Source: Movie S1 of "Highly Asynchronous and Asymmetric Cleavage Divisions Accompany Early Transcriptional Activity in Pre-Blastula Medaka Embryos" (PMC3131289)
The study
The authors examine embryos of the small teleost fish medaka (Oryzias latipes, Carbio strain) from the first cleavages towards the midblastula transition. They use live imaging, fixed and stained embryos and RT-PCR to study the timing of cell divisions, the shape and volume of the cells, and RNA polymerase II phosphorylation and transcription.

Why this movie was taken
It is the reference recording of normal development, filmed in bright field before the confocal work. No fluorescent marker or experimental treatment is described for it. It is a single panel showing one embryo, described as running between the 4-cell and 256-cell stage. Images are 25 s apart; the printed clock (h:min:s) runs from 00:00:00 to 03:27:55 over 500 frames. No scale bar is given, and the viewing angle and temperature during filming are not stated. Colours are those of transmitted light and report no molecule.

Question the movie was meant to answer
How are the divisions of the individual cells timed relative to one another over successive cleavage cycles, and does this timing depend on position in the embryo?

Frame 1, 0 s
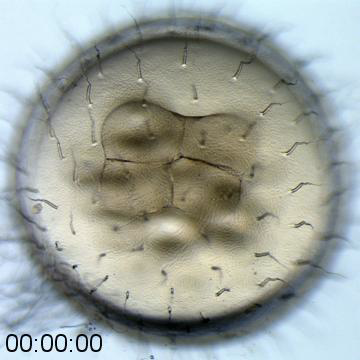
This is a medaka embryo early in cleavage, lying inside its chorion, whose short villi and longer filaments project around it. Medaka cleavage is meroblastic: furrows cut only the cap of cytoplasm at the animal pole, while the large, clear yolk stays undivided. In early teleost embryos generally, maternal proteins and mRNAs drive rapid cycles of DNA replication and mitosis, with almost no growth, so the cells get smaller at each division. Each mitotic spindle sets the next furrow, usually at right angles to the last, and the zygotic genome becomes broadly active only around the midblastula transition.

The movie asks whether the blastomeres keep dividing together as they multiply, or drift apart in time, and whether a cell's position predicts when it divides. Contrast comes only from refraction and absorption, so furrows can be timed directly, but nuclei and cell-cycle molecules cannot.

The embryo is now at the 4-cell stage, seen roughly from the animal pole. Two sets of furrows divide the cap into a two-by-two sheet, meeting slightly out of register at the centre. No blastomere shows a clear new furrow, so the cells are probably between cytokineses. The smooth, lens-like bodies beneath and beside them are probably yolk oil droplets.

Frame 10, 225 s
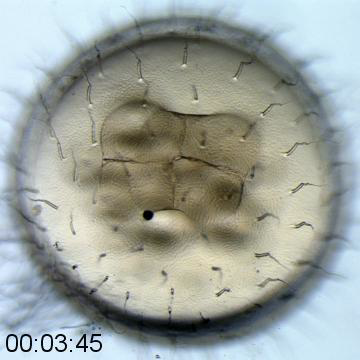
The embryo is probably entering its third cleavage, from four cells towards eight. From about 175 s a faint new line crosses the lower-left blastomere, roughly parallel to the existing boundary between left and right cells. The dome of the upper-left cell also develops a shallow crease in line with it. The right-hand pair widens slightly outward but shows no clear furrow yet. That could be a small lag or simply poorer visibility through the oil droplets, so it is too early to call the division asynchronous.

Between 175 and 200 s, droplets beneath the lower edge also merge abruptly, probably by coalescence, and the new refraction makes the furrow easier to see. The line was already faintly there, so the droplets do not create it.

In teleost embryos, this division typically cuts parallel to the first, giving two rows of four. Probably the anaphase spindles now lie left to right, and their microtubules are directing actomyosin to contract the cortex midway between the separating chromosomes. The older boundaries look fainter, perhaps because the cells are changing shape as they divide. The black sphere that appears is not a blastomere.

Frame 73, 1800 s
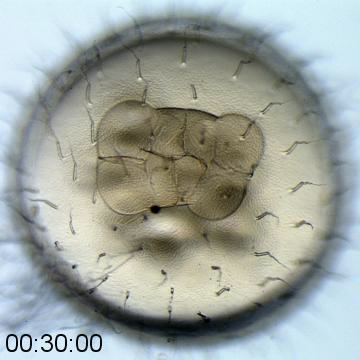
The embryo has completed its third cleavage and now has eight blastomeres in two rows of four, with four inner cells flanked by four corner cells. The new furrows run roughly parallel to the first left–right boundary, as expected. The right-hand pair also divided: its lower furrow is clear by 325–350 s, only 2–3 min after the left-hand ones, and its upper one by 750 s. The lag suspected earlier was therefore at most a few minutes and may only reflect poor visibility, so the divisions look near-synchronous.

No further division follows. Up to about 1275 s the inner cells stand out as a rounded central group. Then, by 1800 s, the corner cells bulge into clear domes, while the inner cells' free edges flatten and their outlines narrow. Probably cortical tension and cell–cell adhesion are rebalancing, with the corner cells pressing on the inner ones. In a nucleus-labelled normal embryo of the same study, corner cells bulge while their interphase nuclei are large, so this is probably an interphase shape rather than mitotic rounding. Replication for the fourth cleavage is presumably under way or complete.

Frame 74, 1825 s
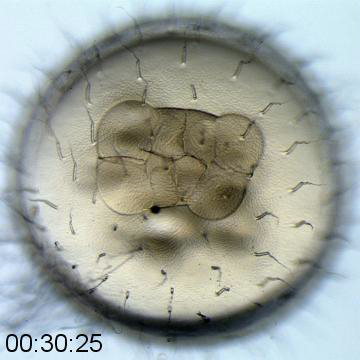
The embryo is still at the eight-cell stage, and in these 25 s no blastomere clearly starts its fourth cleavage. The corner cells keep their domed outlines and the inner cells their flattened free edges, so the shape change described earlier has levelled off or is too slow to see over this step.

The one fast change is in the oil droplets. Beneath the lower-left corner cell and its inner neighbour, a rounded patch of refraction changes in a single step while the cell outlines stay put, probably because two droplets merge. The fainter boundary and the short line in the lower inner pair border this patch, so they are more likely optical or old contacts than a furrow.

About 27 min have passed since the third furrows first showed. Medaka cleavage cycles last about 30–36 min at 24–25 °C (PMC10834446), but roughly 50 min in a nucleus-labelled normal embryo of this study, where such doming belongs to interphase. This embryo's temperature is unknown; its cells are probably still before mitosis. The fourth furrows would be expected to cut across the existing rows, at right angles to the third.

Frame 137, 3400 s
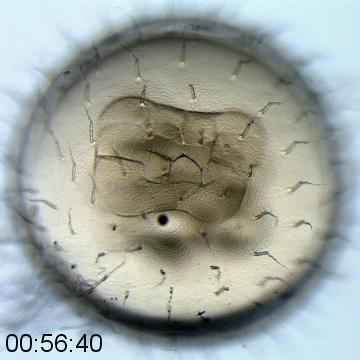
The embryo is making its fourth cleavage, from eight cells towards sixteen, and furrows appear only between 3150 and 3400 s. In all four inner cells, new boundaries cut across the rows at right angles to the third furrows, consistent with spindles turning about 90° each cycle. A fainter line crosses the upper-left corner cell. The other corner cells show no definite furrow, so they may lag or simply be harder to see.

Before this, the corner domes had flattened by about 2100–2600 s and the sheet stayed at eight cells. This probably marks cortical relaxation as mitosis approaches: in a nucleus-labelled normal embryo of this study the corners flatten as the nuclei condense, and in large eggs of other animals the cortex relaxes on entering M-phase and contracts again as Cdk1 stops restraining RhoA (PMC5636809). The lower corners round up again by about 3125 s, just before furrows show. Roughly 40–53 min separate the two rounds of furrows.

If completed, this division will enclose four central cells among neighbours, giving the embryo its first distinct inner and outer positions.

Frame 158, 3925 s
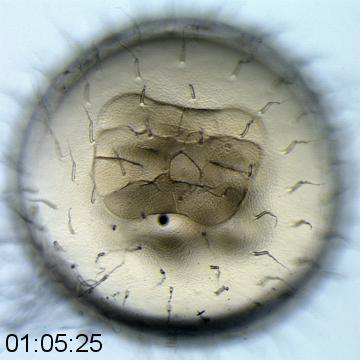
The embryo is completing its fourth cleavage, as the corner cells divide to give a probable 16-cell, four-by-four sheet with four cells enclosed at the centre. The upper-left corner furrow sharpens by 3500 s. The lower-left boundary reaches the margin by about 3450–3500 s and the upper-right one by about 3575–3650 s, leaving small indentations where they meet it. The lower-right division is least certain: its furrow lengthens but is hard to follow to the edge.

Corner furrows therefore become visible about 2–6 min after the inner ones. In other medaka embryos anaphase is well synchronous up to the 16-cell stage (PMC10834446), so the delay more likely reflects furrows spreading outward across larger cells, or poor visibility at the edge, than a later mitosis.

After about 3750 s little new furrowing appears. Instead, older boundaries between left and right cells regain contrast, and the central cell's outline becomes more angular. Probably actomyosin constriction is giving way to membrane addition and cell-cell adhesion, with neighbours now pulling on shared contacts as the next cycle begins.

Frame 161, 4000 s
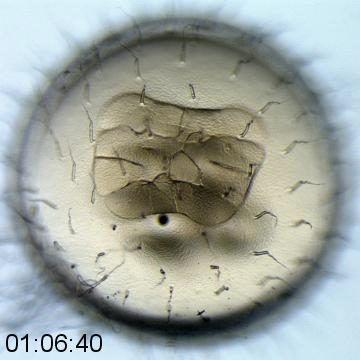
The 16-cell sheet is settling after its fourth cleavage, but its fastest changes come from the oil droplets beneath it. Between 3925 and 3950 s a rounded pattern of light and dark refraction reverses across several right-hand cells at once, probably as two droplets coalesce under them. A second step follows at 4000 s, mainly beneath the lower-left cells. The contact running from the enclosed central cell toward the right margin loses contrast inside the first pattern while the cells around it keep their places. It is therefore more likely hidden than opened, and the lower-right division cannot be judged here.

Elsewhere, left–right boundaries sharpen. A short edge extends from the central cell's apex to the row above, and by 3975–4000 s a faint line crosses the left part of the bottom row, as the refraction there changes. This line lies where the third-cleavage boundary between corner and inner cells should be. With only about 10–14 min since the fourth furrows appeared, it is more likely an old contact becoming visible than a fifth furrow.

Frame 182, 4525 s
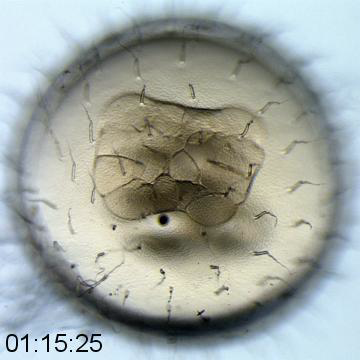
The embryo stays at about 16 cells, probably in interphase, while its cells rearrange their contacts. The lower-right corner cell changes most: from 4250 to 4350 s an edge emerges along its inner side, and by 4450 s the cell is a distinct oval, with a notch where that edge meets the margin by 4525 s. The edge runs along the row, as a fourth furrow should, so that division now looks complete and the contact obscured at 3950 s had not opened.

The bottom row now resolves into four cells, its left inner one rounding up, which supports reading the faint line there as an old third-cleavage boundary. Meanwhile the left boundary between the top two rows fades, perhaps as those cells flatten together or the contact tilts.

Corner cells also domed mid-cycle at the eight-cell stage, so this rounding probably reflects a renewed rise in cortical tension during interphase. Only about 19–23 min after the fourth furrows appeared, no clear fifth furrow is visible.

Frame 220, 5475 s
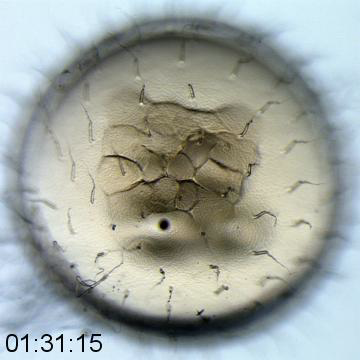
The embryo stays at about 16 cells, and its outer cells flatten while the inner ones become more distinctly outlined. The lower-right corner cell keeps its oval dome until about 4850 s, then its edge softens from 5000 s. The lower-left corner cell's margin fades over much the same period. This repeats the doming and flattening seen at the eight-cell stage, so it probably reflects a cortical tension cycle, with relaxing actomyosin letting cell-cell and cell-yolk contacts spread.

Boundaries sharpen gradually among the inner cells. From about 5000 s, an edge joins the enclosed central cell to the contact on its right, and by 5325–5475 s the right inner cell of the bottom row has a compact, rounded outline. These edges fit the expected four-by-four layout, so they are more likely older contacts coming into view than fifth furrows.

At 35–39 min after the fourth furrows appeared, the cells may be nearing mitosis. The previous gap was 40–53 min, so no delay is evident, and the inner rounding alone does not show mitosis.

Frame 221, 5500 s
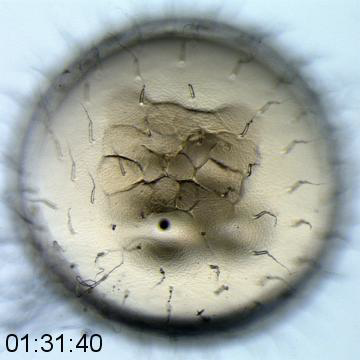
The embryo stays at about 16 cells, and no blastomere clearly starts its fifth cleavage in these 25 s. The inner cells keep the compact, well-outlined shapes they had gained by 5475 s. No new line crosses them or the outer cells, and the contacts between rows hold their positions. The sheet is therefore mechanically steady on this timescale, so the earlier flattening and sharpening must be slow processes.

The clearest change lies beneath the lower edge, where the light and dark bands of an oil droplet reorganise in one step within a rounded area. Probably this droplet has absorbed or been displaced by a neighbour; the change crosses no cell boundary in the sheet and is not evidence of division.

About 35–39 min have passed since the fourth furrows appeared, still just short of the previous 40–53 min gap. The cells could already be in mitosis with spindles forming, since a furrow normally shows only after anaphase begins, but without visible nuclei this remains a guess.

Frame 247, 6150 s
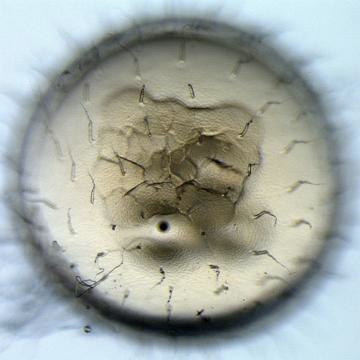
The embryo is starting its fifth cleavage, from 16 cells towards 32, and both inner and corner cells show it. Until about 5825 s the two central cells tighten into smooth, rounded polygons, while the right inner cell of the bottom row loses its clear right-hand outline by about 5750 s. Between 5925 and 6050 s the central contacts wrinkle and break into short edges. By 6150 s, new lines run up from them into the row above, across the fourth-cleavage boundaries, as fifth furrows should. Neither central cell is cleanly cut in two; in medaka, spindles of the four central blastomeres tend to stand perpendicular to the sheet at this division (PMC10834446), so their daughters may stack out of view.

In the lower-left corner cell a boundary appears by about 6025 s, and by 6150 s it sets off a domed outer part. At least one outer cell therefore divides within minutes of the centre, so any lag is small.

The upper corner cells bulge at the margin too. Doming at this phase fits cortical contraction returning as Cdk1 falls at mitotic exit, as in other large eggs (PMC5636809). At 45–50 min after the fourth furrows, the timing matches the previous gap, so no slowing is evident.

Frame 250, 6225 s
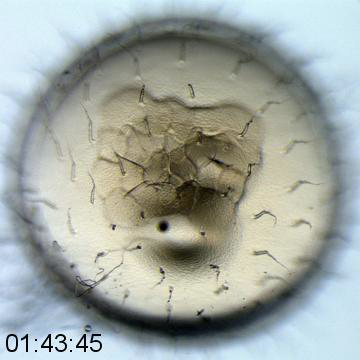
Two oil droplets beneath the lower edge of the embryo coalesce, while the fifth cleavage continues above. At 6150 s they refract light as two neighbouring bodies. By 6175 s they form one elongated body, which rounds up by 6200-6225 s as surface tension would make it do. Medaka oil droplets are known to fuse progressively during early development. The fused droplet bends light differently, so the curved outline lost from the lower-right cells need not mean that a contact opened.

A short line now crosses the right inner cell of the bottom row, running down from its upper boundary from 6175 s onward, and a fainter one crosses the edge cell to the right of the central pair by 6225 s. Their orientation fits fifth furrows driven by actomyosin contraction, but the changed refraction could have revealed them. The boundary in the lower-left corner cell, seen before the fusion, persists. Two outer cells may thus be dividing within about 5 min of the centre, so the sheet is still nearly in step.

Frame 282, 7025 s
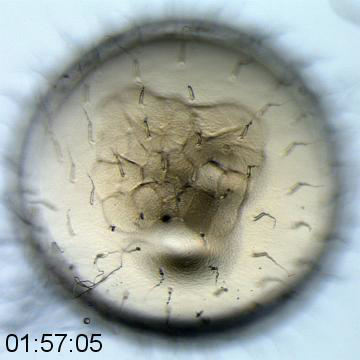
The embryo carries its fifth cleavage through, and outer cells now appear divided as well as inner ones. In the lower-left corner cell the boundary deepens, leaving a smooth oval outer cell beside a rounded inner one by 6525–6625 s. In the edge cell to the right of the central pair, a line spans the whole cell and meets a notch in its upper contact by 6400 s, so that furrow is probably real. By 6525 s a straight boundary also separates a darker from a paler part of the lower-right corner cell; these are probably daughters, although the droplet beneath sets their tone. All three boundaries cross the rows, as expected, and actomyosin constriction is probably giving way to membrane addition and adhesion.

The curved edge beside the left inner cell of the bottom row, clear by 6625 s, lies where an older third-cleavage boundary ran and is probably not new. The line in the right inner cell fades, so its division stays unconfirmed. The right central cell first shows a small upper polygon and then, by 6775 s, a single rounded outline, which could be a daughter sinking below the surface. Hidden layers and poor edges still prevent a count of 32 or a firm inner-to-outer lag.

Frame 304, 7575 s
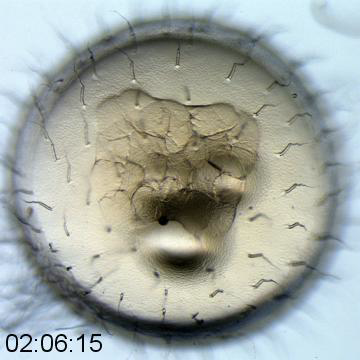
The embryo is probably in interphase after its fifth cleavage, and the fastest change lies in the oil droplets rather than the blastomeres. Between 7025 and 7075 s, stacked light and dark bands reverse beneath the central and left inner cells, probably as droplets fuse or shift under one another; little follows until 7475 s. Shading spreads across the left inner cell of the bottom row, but contacts outside the affected column do not move. The boundary between the dark and pale parts of the lower-right corner cell keeps its place through this step and through the later refocusing, so it is probably a real contact between two daughters.

Small domed outlines beside the left inner cell also appear by 7125 s and persist, probably existing daughters revealed by the new refraction. By 7575 s the focal plane has moved deeper, bringing out short boundaries across the upper inner cells and a narrow cell in the left part of the third row. These fit fifth furrows made earlier, so the sheet is probably near 32 cells, though the timing of these particular furrows cannot be recovered.

About 24–28 min after the fifth furrows first appeared, no clear sixth round has begun.

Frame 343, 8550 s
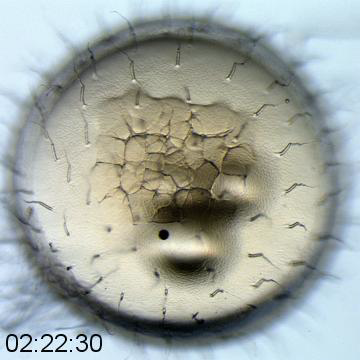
The embryo is probably beginning its sixth cleavage, from about 32 cells towards 64, with the inner cells showing it first. Until about 8400 s their contacts sharpen slowly into a mosaic of polygons while the outer margin softens and fades at the lower right. This resembles the late 16-cell stage and suggests adhesion and cortical tension readjusting before division. Because it is gradual, the focus shift I invoked at 7575 s cannot be the whole explanation.

Between 8400 and 8550 s the change quickens: short new edges subdivide cells left of centre, and a faint line crosses the domed cell in the lower row. Probably actomyosin furrows are forming after anaphase. In zebrafish this cleavage is largely horizontal and stacks the cells, so some edges could instead be overlapping layers.

That is roughly 38–42 min after the fifth furrows appeared, so no slowing is evident. Outer cells, including the large smooth upper-right one, show no clear furrow. An inner-to-outer lag is possible, but their edges are poorly resolved.

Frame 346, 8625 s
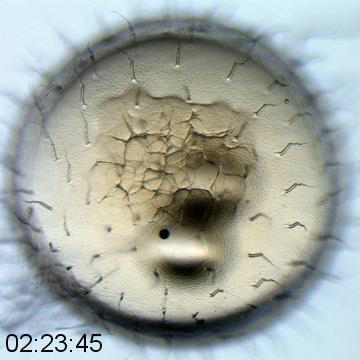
Two processes overlap here: the inner cells continue their sixth cleavage, while an oil droplet beneath the right half has probably fused or shifted. Between 8550 and 8575 s the shading reverses abruptly: the dark cell right of centre turns pale and the pale outer cell beside it darkens, yet the main contacts around them stay in place. The cells themselves have therefore hardly moved. The dark band under the lower row then draws in from the left by 8600 s, as a droplet rounding up under surface tension would.

Left of centre, where the shading is steadier, edges sharpen around small rounded cells, and short wrinkled contacts appear in the lower row. These fit furrows tightening through actomyosin contraction, although the lower-row contacts lie where refraction changed. The line across the domed cell persists, supporting a real furrow or contact there.

The right-hand outer cells are now better outlined but show no definite new furrow. That is compatible with a lag behind the inner cells, but does not yet establish one.

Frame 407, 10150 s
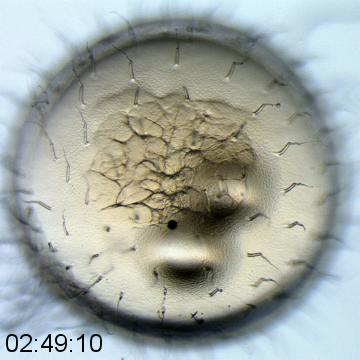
The embryo finishes its sixth cleavage early in this interval, giving about 64 cells, and then the blastomeres pack into a more compact, probably layered cap. Outer cells divide now: near the left margin new boundaries cut the large cells at about 8800–8950 s, and the smooth upper-right cell loses its inner end to a new edge by about 8800 s and a marginal strip by about 9100 s. The inner furrows first showed at 8400–8550 s, so the outer ones follow by roughly 5–10 min. The left-hand cells lie clear of the droplets, which makes a real inner-to-outer lag likely, though visibility still blurs the exact figure. In other medaka embryos some smaller cells enter anaphase earlier from about the 32-cell stage (PMC10834446).

The squarish margin rounds up mainly by 9400 s, while central polygons become narrow, overlapping arcs. Probably cell-cell adhesion and cortical tension are drawing the cells together, with some daughters now lying above others, so surface outlines no longer give a cell count.

From 9650 s fine wrinkles gather in the centre and persist. Only about 27-29 min have passed since the sixth furrows appeared, against 38-42 min before, so overlapping contacts or membrane folding are likelier than a seventh cleavage.

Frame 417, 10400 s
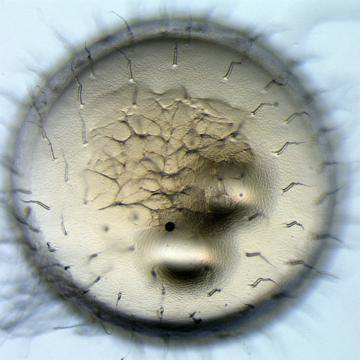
The blastomeres keep their positions and start no clear seventh cleavage, so the roughly 64-cell cap is probably still between divisions. The focal plane moves twice: towards the chorion over the cap at 10175 s, then back down at 10400 s, as the villi lose and regain their sharpness. Between these jumps the contacts and central wrinkles change little, which suggests that cortical tension and adhesion are nearly balanced on this timescale.

At 10400 s most villi are about as sharp as at 10150 s, yet many of the fine central wrinkles are gone, while broader polygonal contacts and the rounded cells along the upper margin stand out. The plane may not have returned to exactly the same depth, but some of this loss is probably real, as folded membrane is taken up by cells becoming smoother and rounder. The newly clear edges appear with the refocusing and are not new furrows, and wrinkles that fade without leaving smaller cells were folds rather than cleavage.

About 31-33 min have passed since the sixth furrows appeared, short of the previous 38-42 min gap, so this quiet period implies no slowing. Some cells could already be in mitosis, but without visible nuclei that cannot be tested.

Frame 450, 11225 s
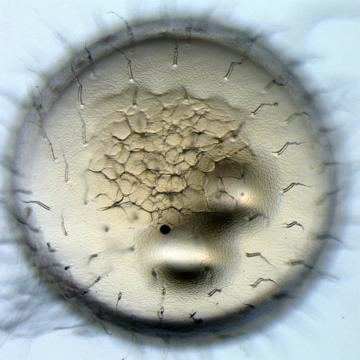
The embryo is probably entering its seventh cleavage, from about 64 cells towards 128, and the central cells lead. From 10550 to 10950 s blastomeres near the centre swell into smooth, rounded outlines as their contacts darken. This rounding just precedes furrowing, so it may be mitotic cortical stiffening, though no nuclei are visible. Between 10950 and 11225 s, short edges break the centre into smaller cells. Right of centre, one large cell is replaced by two smaller, rounded ones, while a wide cell below the centre becomes notched, probably as actomyosin furrows tighten after anaphase. The chorion's villi keep their sharpness, so refocusing does not explain this.

Towards the upper left the change is graded: cells partway to the margin crumple and subdivide between about 11075 and 11225 s, while the marginal cell beyond them stays large, with only a faint edge near its outer end by 11225 s. This is good evidence for an inner-to-outer lag, resembling the centre-to-margin division waves known in zebrafish. The gap from the sixth furrows is about 40–47 min, against 38–42 before, so any slowing is small and uncertain.

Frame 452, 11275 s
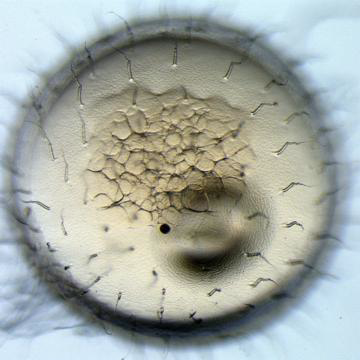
Two oil droplets beneath the lower right of the embryo coalesce, while the seventh cleavage continues above them. At 11225 s they refract light as separate bodies. By 11250 s they form one bent, elongated body, which is more compact by 11275 s as surface tension at the oil-water interface pulls it towards a sphere. Its upper edge withdraws from under the cap, so polygons near the right margin lose their shading and look crisper. Those cells were probably there already, since the contacts crossing the droplet region keep their places.

Below the centre, the wide, notched cell now looks split into a narrow left part and a larger, rounded right part. This fits a furrow closing by actomyosin constriction, although the altered refraction nearby leaves the split tentative. In the large marginal cell at the upper left, well away from the droplet, the faint edge near its outer end becomes more curved and better defined. It is probably an early furrow, so the margin seems to start dividing about 5 min after the centre, but 50 s is too short to measure the lag firmly.

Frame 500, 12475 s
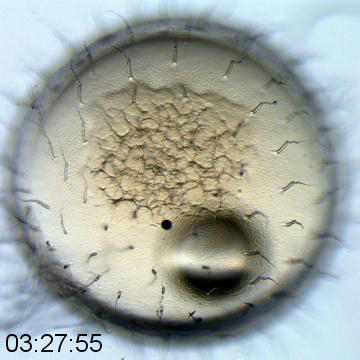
The embryo finishes its seventh cleavage early in this interval, reaching about 128 cells, and then packs them into a finer, overlapping cap. In the marginal upper-left cell the new edge closes off a lens-shaped outer part by 11300–11350 s, and oblique edges flank it by about 11525 s. These furrows follow the first central ones, from 10950 s, by about 5–6 min and lie far from the droplets, which strengthens the case for an inner-to-outer lag, perhaps because larger outer cells reach mitosis later. Layering still prevents a firm measurement.

From 11875 s central contacts crumple into fine wrinkles, while the lower-left margin draws in slightly, probably through cell-cell adhesion and cortical tension. Surface outlines do not become smaller again, and only about 21–25 min have passed since the seventh furrows appeared, so mid-cycle folding, as after the sixth cleavage, is likelier than an eighth. With rounds every 40–50 min, five fit into this recording since the 4-cell stage. A missed round is unlikely, and the described 256 cells would need a division that has not visibly begun.

The fused oil droplet is round by 11475 s, then shifts away from the cap.

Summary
This medaka embryo subdivides a cap of cytoplasm on an uncut yolk. The cap's area changes little from 0 to 12475 s while its cells become much smaller, as expected of cleavage without growth. In early teleost embryos, maternal products drive the cycles, spindles place the furrows, and actomyosin closes them.

Starting from four cells, the third cleavage (about 175–750 s) gave two rows of four. The fourth (3150–3650 s) cut across those rows and enclosed four central cells. The fifth began around 5925–6025 s, the sixth around 8400–8550 s, with outer furrows until about 9100 s, and the seventh ran from about 10950 to 11525 s. First furrows were therefore roughly 41–50 min apart, without slowing. Other medaka embryos cycle every 30–36 min at 24–25 °C (PMC10834446), so this one may have been cooler; a nucleus-labelled normal embryo of the same study took about 50 min. Between rounds, cells domed, flattened, wrinkled and repacked, probably through changing cortical tension and adhesion. From about 9000 s the cap was overlapping and probably layered. I infer about 128 cells at the end. No eighth round is visible, so the described 256 cells are not confirmed here.

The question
The movie answers this largely. The third divisions were near-synchronous, within minutes. At the fourth, corner furrows became visible 2–6 min after the inner ones, and at the fifth the lower-left corner cell divided within minutes of the centre; other medaka embryos have synchronous anaphase up to the 16-cell stage (PMC10834446). Later lags look more consistent: at the sixth, inner cells furrowed from 8400–8550 s and outer ones at about 8800–9100 s; at the seventh, the centre from 10950 s, intermediate cells by 11075–11225 s and a marginal cell from about 11225–11350 s. Timing therefore probably depends on position, with central cells leading by about 5–10 min while the rounds stay distinct: waves rather than loss of order. In the study's nucleus-labelled normal embryo, central nuclei also condense and divide first at the 32-cell stage. Furrows are not mitoses, however, and poor visibility at the margin, refraction and layering limit the precision here.

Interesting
First, cells enclosed at the centre have smaller surface outlines than their neighbours (3925, 8625 s). In other medaka embryos the inner blastomeres are already smaller at the 8-cell stage, and spindles of the four central cells tend to stand perpendicular to the sheet at the fifth division (PMC10834446). Small size may help central cells reach mitosis first. The outlines are fairly certain, that link is a guess. Three-dimensional tracking of membranes and nuclei would test whether volume or position predicts timing.

Second, corner cells dome and flatten between furrow rounds (1225–2600 s, 4450–5475 s) and bulge again at cleavage (6150 s). In the nucleus-labelled embryo they dome with interphase nuclei and flatten as nuclei condense, so the cortex probably relaxes on entering mitosis and contracts as Cdk1 falls, as in other large eggs (PMC5636809). I am fairly sure of the shape changes and moderately sure of the phase. Imaging myosin and RhoA activity, and testing mild myosin inhibition, would help.

Third, oil droplets repeatedly merge: abrupt, rounded changes of refraction occur at about 200, 1825, 3950, 5500, 6175, 7050, 8575 and 11250 s, while cell contacts stay in place. Two clearly become one at 6175 and 11250 s; the others are probable fusions. A large droplet ends beside the cap, and its drift could be cytoskeletal transport, buoyancy or displacement by cells. Labelled droplets could be tracked with embryos reoriented or microtubules depolymerised.

